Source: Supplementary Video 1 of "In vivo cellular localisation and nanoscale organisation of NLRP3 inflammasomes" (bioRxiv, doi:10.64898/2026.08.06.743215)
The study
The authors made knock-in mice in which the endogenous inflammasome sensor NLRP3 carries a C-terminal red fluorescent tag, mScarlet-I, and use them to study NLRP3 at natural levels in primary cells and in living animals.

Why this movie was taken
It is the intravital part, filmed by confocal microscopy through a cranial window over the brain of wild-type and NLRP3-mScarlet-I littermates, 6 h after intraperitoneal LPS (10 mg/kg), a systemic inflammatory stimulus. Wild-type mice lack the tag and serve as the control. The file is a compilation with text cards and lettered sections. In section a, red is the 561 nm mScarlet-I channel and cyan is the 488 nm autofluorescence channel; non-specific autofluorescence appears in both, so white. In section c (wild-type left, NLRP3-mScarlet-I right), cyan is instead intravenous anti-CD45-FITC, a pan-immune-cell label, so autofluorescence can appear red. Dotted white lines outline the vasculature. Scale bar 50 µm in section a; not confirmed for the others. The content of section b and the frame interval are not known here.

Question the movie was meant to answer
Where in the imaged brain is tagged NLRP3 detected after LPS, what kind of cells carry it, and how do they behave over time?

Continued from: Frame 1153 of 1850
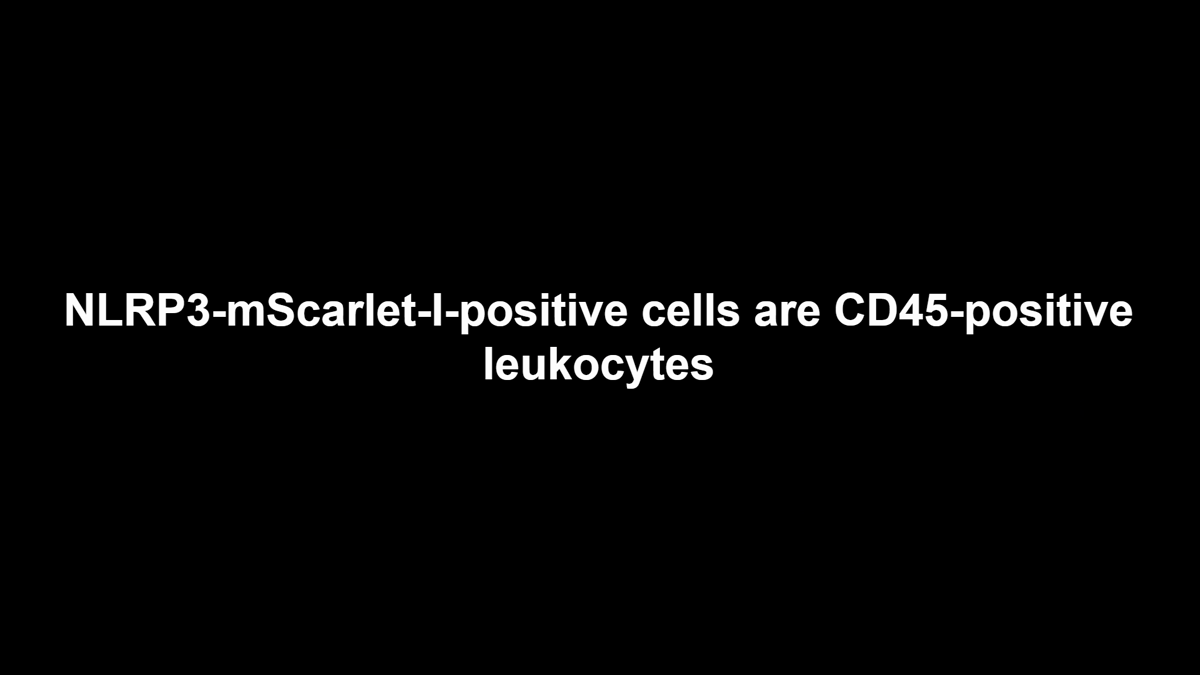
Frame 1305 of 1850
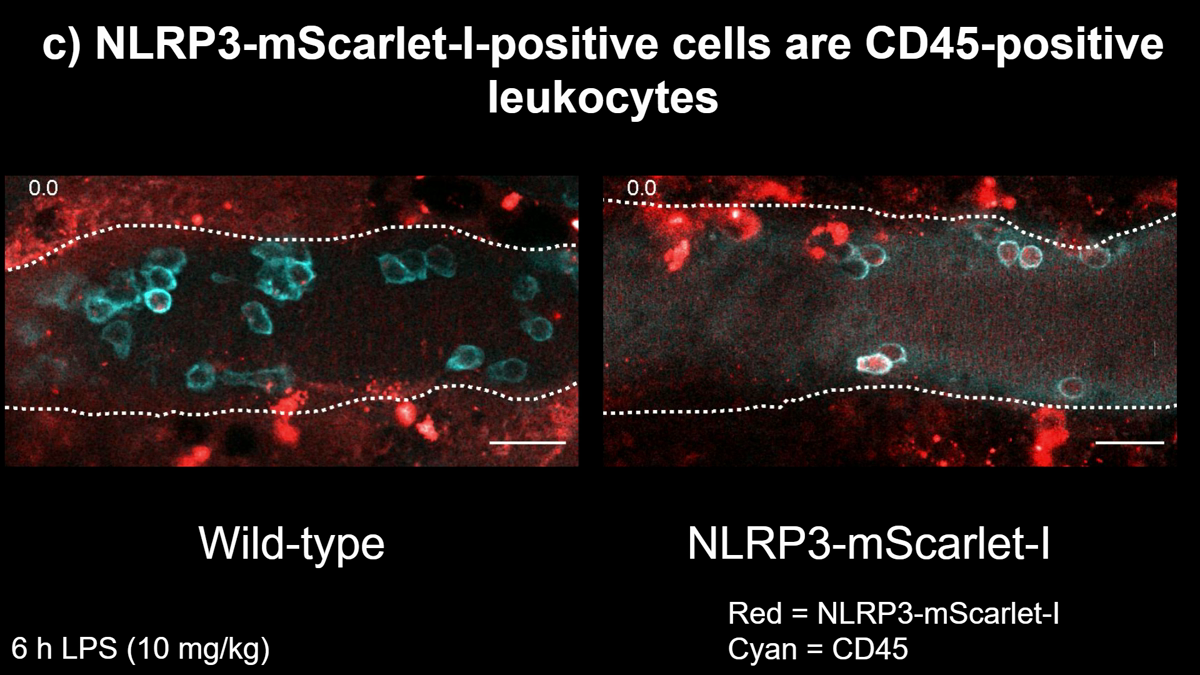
LPS has drawn CD45-positive leukocytes to the vessel walls in both genotypes, but only the tagged mouse has cells whose interiors carry clear mScarlet-I. The best examples are a bright cell by the lower wall and two matching round outlines by the upper wall, which could be two cells or one moving cell recorded twice during the scan: a CD45 rim encloses NLRP3 signal, as expected for a surface phosphatase around a cytosolic sensor. This directly supports the leukocyte identity I had inferred. Neighbours such as the group beside the upper-wall autofluorescent body have CD45 rims but little NLRP3, so expression probably differs between leukocyte types or priming states.

Wild-type leukocytes are abundant, mostly with dark interiors, so the earlier "empty" wild-type lumens probably held leukocytes that were simply unlabelled. Several are clustered or teardrop-shaped, and one near the lower wall has a long extension, suggesting adhesion, crawling or drag by flow; one time point cannot separate these.

Irregular mScarlet-channel bodies near the tagged vessel's upper wall lack CD45 rims and resemble wild-type extravascular material, so they are probably autofluorescent.

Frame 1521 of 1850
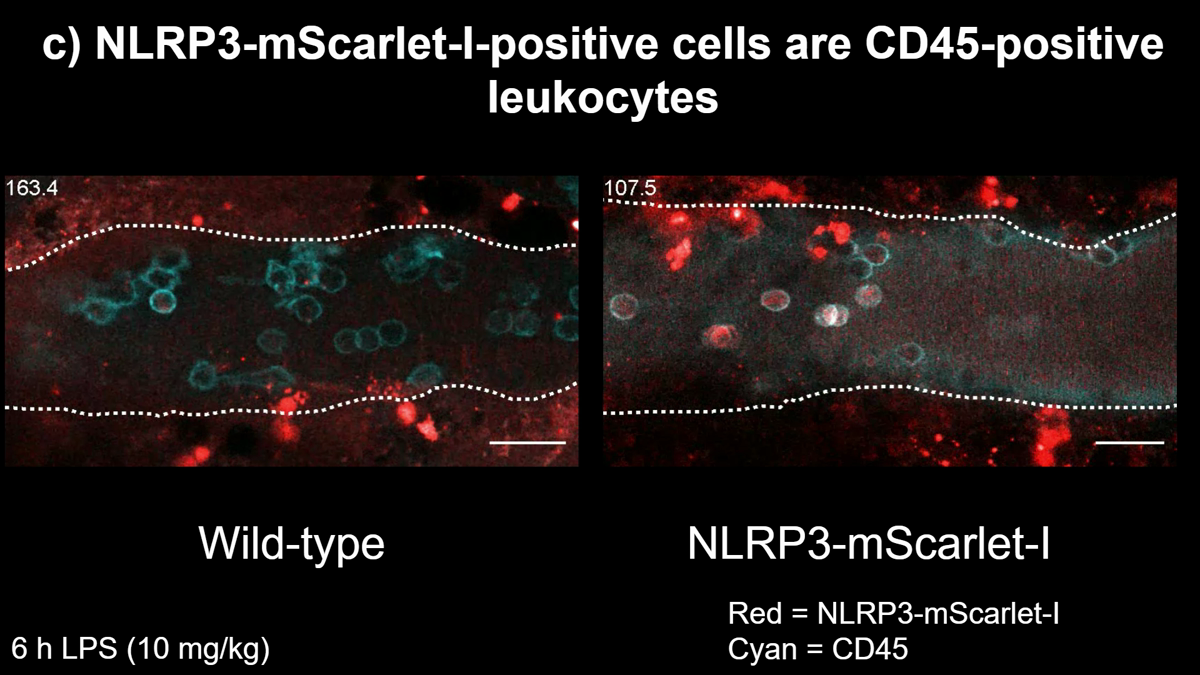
An NLRP3-rich leukocyte lets go of the endothelium and rolls away in view. In the tagged mouse, the bright lower-wall cell creeps less than a diameter up to about 67.5, rounds up, and from 70.0 travels about nine cell diameters along the wall by 97.5, slowing and speeding up on the way. Its neighbour, with a CD45 rim but little NLRP3, stays behind. At about a third of a diameter per clock unit, or roughly 3 µm/s if the units are seconds and the cell is about 10 µm wide, this is slow rolling rather than crawling, which in muscle venules runs near 10 µm/min (PMC4007766). It shows that holding was reversible, as when integrin bonds yield and selectin bonds take over.

Once this single cell moves, it appears as two outlines that merge when it pauses, so a moving cell is recorded more than once per scan. The matching upper-wall outlines, gone by 7.5, were therefore probably one cell, and the several CD45-rimmed outlines in the lumen by 107.5, most with clear NLRP3, represent fewer cells. One of these, with bright NLRP3 and a weak CD45 rim, moves more slowly.

Stable wild-type clusters hold to 163.4, as does the cell with the long extension, while rows of two or three round outlines pass by, probably repeats of single cells. One teardrop-shaped cell advances by a diameter or more and joins a cluster, which suggests crawling. Recruitment thus does not need the tag. CD45 and mScarlet-I dim even on stationary cells, probably through bleaching, and weak interior spots in wild-type mean faint mScarlet-channel signal is not proof of NLRP3.

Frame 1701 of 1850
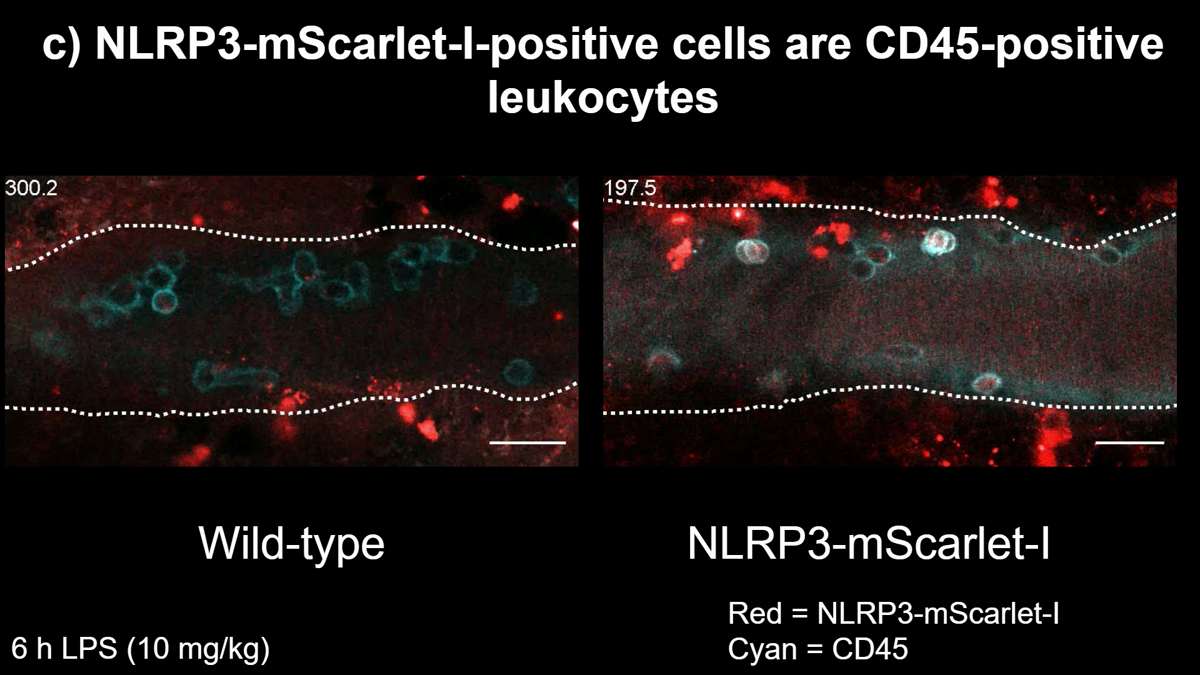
LPS-activated endothelium keeps exchanging NLRP3-rich leukocytes while holding a more stable set in place. In the tagged vessel, most of the group seen at 107.5 leaves, but the cell with bright NLRP3 and a weak CD45 rim can be followed about six diameters down the vessel by 137.5, and, dimmer, to about 160. It moves steadily and its outline is soft, so it probably rolls on a part of the wall away from the focal plane. Another bright cell advances about two diameters along the lower wall between 125.0 and 137.5, then nearly stops, as expected if rolling gives way to firmer adhesion. More CD45-rimmed cells with NLRP3 follow along both walls; a cell still sits close to the stopping place at 197.5, though a follower may have replaced the first near 170.

One held cell with little NLRP3 lengthens along the vessel, first with a point on its upstream side near 150 and then as a long oval by 185.0–197.5, probably crawling, spreading or being stretched by flow. The resident group beside the upper-wall autofluorescent body also stays, with little NLRP3 inside, as at the start. Newcomers are brighter than these held cells, which supports bleaching and means some apparently NLRP3-low cells may have lost fluorescence.

Wild-type clusters persist but loosen, and one cell there keeps a whitish rim, a reminder of background in both channels. No wall crossing or lasting speck is visible.

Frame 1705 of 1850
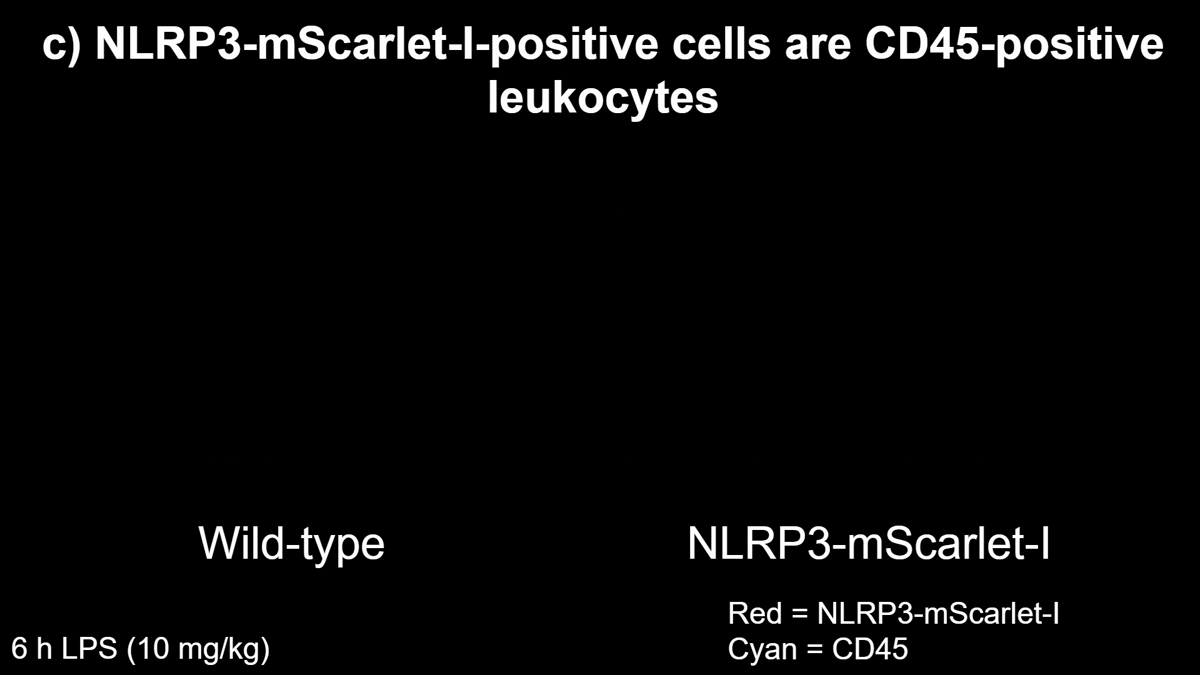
The time-lapse stops here: both vessels go blank together, so this is not cell loss. At the last view (197.5 on the tagged mouse's clock), LPS-activated endothelium still held CD45-rimmed cells along both walls, some with mScarlet-I signal inside. That supports NLRP3 in blood-borne leukocytes that stop, roll along the wall or leave.

The brightest of these cells were pale at the rim, meaning signal in both channels. Because a wild-type cell had a similar rim, the mScarlet-I signal inside a CD45 outline is the safer evidence for NLRP3.

Neutrophils and monocytes remain unresolved, since CD45 marks both. The footage showed no convincing wall crossing, bursting or lasting speck. Dispersed, primed NLRP3 is therefore the simplest reading, but small or brief inflammasomes could have been missed, and NLRP3 in tissue outside the vessels, where autofluorescence is strong, is not ruled out.

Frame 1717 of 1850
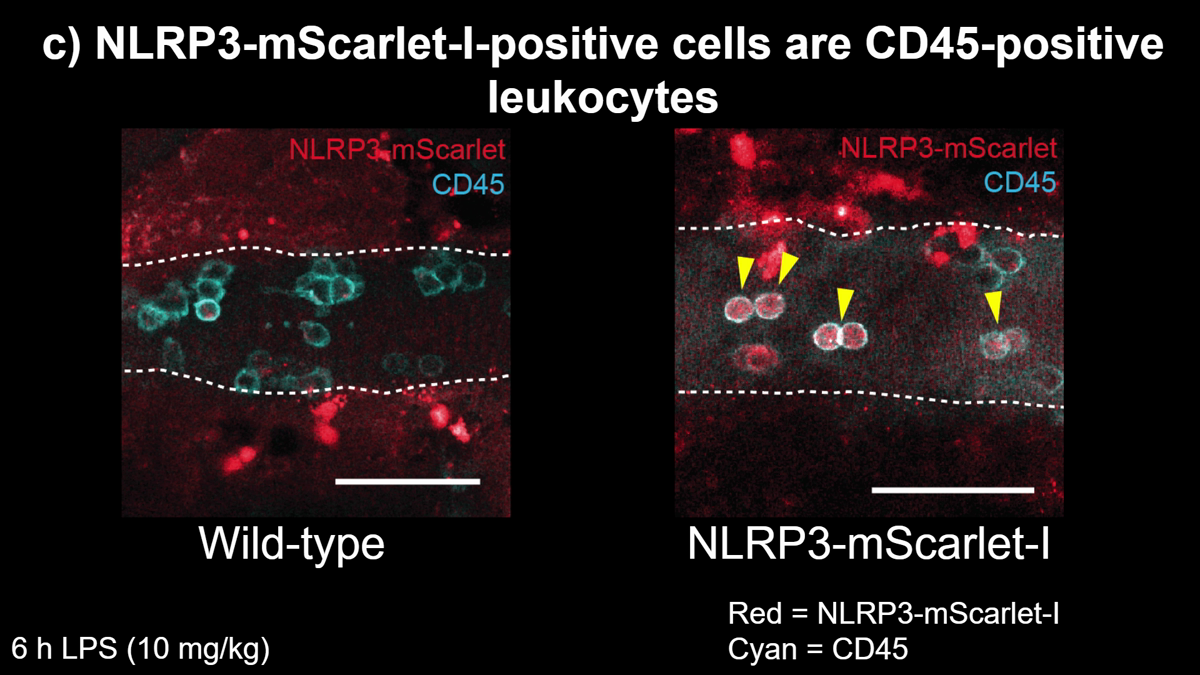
Blood-borne leukocytes carry NLRP3 inside a CD45-positive surface. An annotated still of the two vessels now marks round luminal cells with arrowheads, where grainy mScarlet-I signal fills much of the interior within a CD45 rim. The tagged vessel repeats the moment at about 102.5 in the time-lapse, so this is no new recruitment.

An unmarked cell below the first pair has bright NLRP3 around a dimmer centre, probably the nucleus, but only a weak CD45 rim, probably because it lies partly out of focus; in the time-lapse it was the slow traveller that could be followed down the vessel. Cells near the upper wall have CD45 rims with little NLRP3, again suggesting differences between leukocytes. Wild-type interiors are mostly dark, though one pale-rimmed cell shows some background.

The marked outlines lie in matching pairs along the vessel. Because a single cell in the time-lapse turned into such a pair when it moved and merged again when it paused, each pair is probably one rolling cell recorded twice, so the image should not be read as leukocyte doublets. A tiny pale spot in one is not mScarlet-specific enough to call an inflammasome.

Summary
Systemic LPS activates vessel endothelium and primes innate immune cells; in other systems, priming raises NLRP3 before a second signal triggers inflammasome assembly. Here, 6 h after LPS, brain-surface vessels of tagged mice carried rounded, NLRP3-rich cells absent from wild-type lumens. In section a, some held in place while others came and went, thinning to about half by 163.4 (clock units unmarked), crowding again, ebbing near 281 and recovering; one slid about 70 µm along the lower wall between 212.8 and 235.6. In section b, one cell travelled along the wall and slowed by 35.0; another crossed the branch mouth at 80.0–87.5, held at the far corner to about 120.0, then moved on by 180.0. In section c, CD45 rims enclosed mScarlet-I signal, identifying leukocytes. One NLRP3-rich cell held for about 70 units, then rolled about nine diameters along the wall by 97.5. Wild-type leukocytes also accumulated and clustered, so recruitment does not require the tag. I saw no convincing wall crossing, bursting or lasting speck, which fits primed, dispersed NLRP3.

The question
The movie answers most of this. Clearly detectable tagged NLRP3 lies in blood-borne leukocytes within vessels: luminal mScarlet-I cells appear in the tagged mouse but not wild-type (frames 177–581), and CD45 rims surround the signal (1305–1717). Their behaviour ranges from holding, through slow travel along the wall, to disappearance downstream (177–581, 761–1149, 1305–1701). Adhesion and rolling are both well supported: single cells can be followed along the wall at roughly 3 µm/s, if the clock counts seconds, which is much faster than typical neutrophil crawling (about 10 µm/min, PMC4007766) and a little slower than monocytes rolling in malaria-inflamed brain venules (about 5–23 µm/s, PMC4102563). Moving cells appear two or three times in one image, so outlines overstate cell number. CD45 cannot separate neutrophils from monocytes. Strong extravascular autofluorescence, also present in wild-type, means low NLRP3 in microglia, perivascular cells or endothelium is not excluded.

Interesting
First, CD45-positive cells in the tagged vessel differ in mScarlet-I from the first view of section c onward (1305, 1521, 1717). Different lineages or priming states could explain this; I am moderately confident, since held cells bleach but the low cells were already low at the start. Ly6G, Ly6C and lymphocyte labels, with flow cytometry before and after LPS, would test it.

Second, the tagged lumen has more diffuse mScarlet-channel haze than wild-type in section b (761, 1149), and it does not fade while held cells do, as expected of something renewed by blood flow. It could come from fast or out-of-focus cells, NLRP3 in platelets, or released protein. My confidence in NLRP3 as its source is low because display settings may differ. Matched settings, faster scanning, platelet labelling and plasma measurements would separate these.

Third, stable leukocyte clusters persist in wild-type, and one cell there keeps a long extension on its downstream side (1305, 1521, 1701). Clusters could mean shared adhesion sites or secondary capture. Rolling neutrophils trail tethers behind and throw slings in front (PMC4928115), so the extension is unlikely to be a trailing tether; a flow-drawn tail or a stretched second cell is possible. The clusters are clear, their cause uncertain. Blocking P-selectin, PSGL-1 or integrins during faster volumetric imaging would test this.

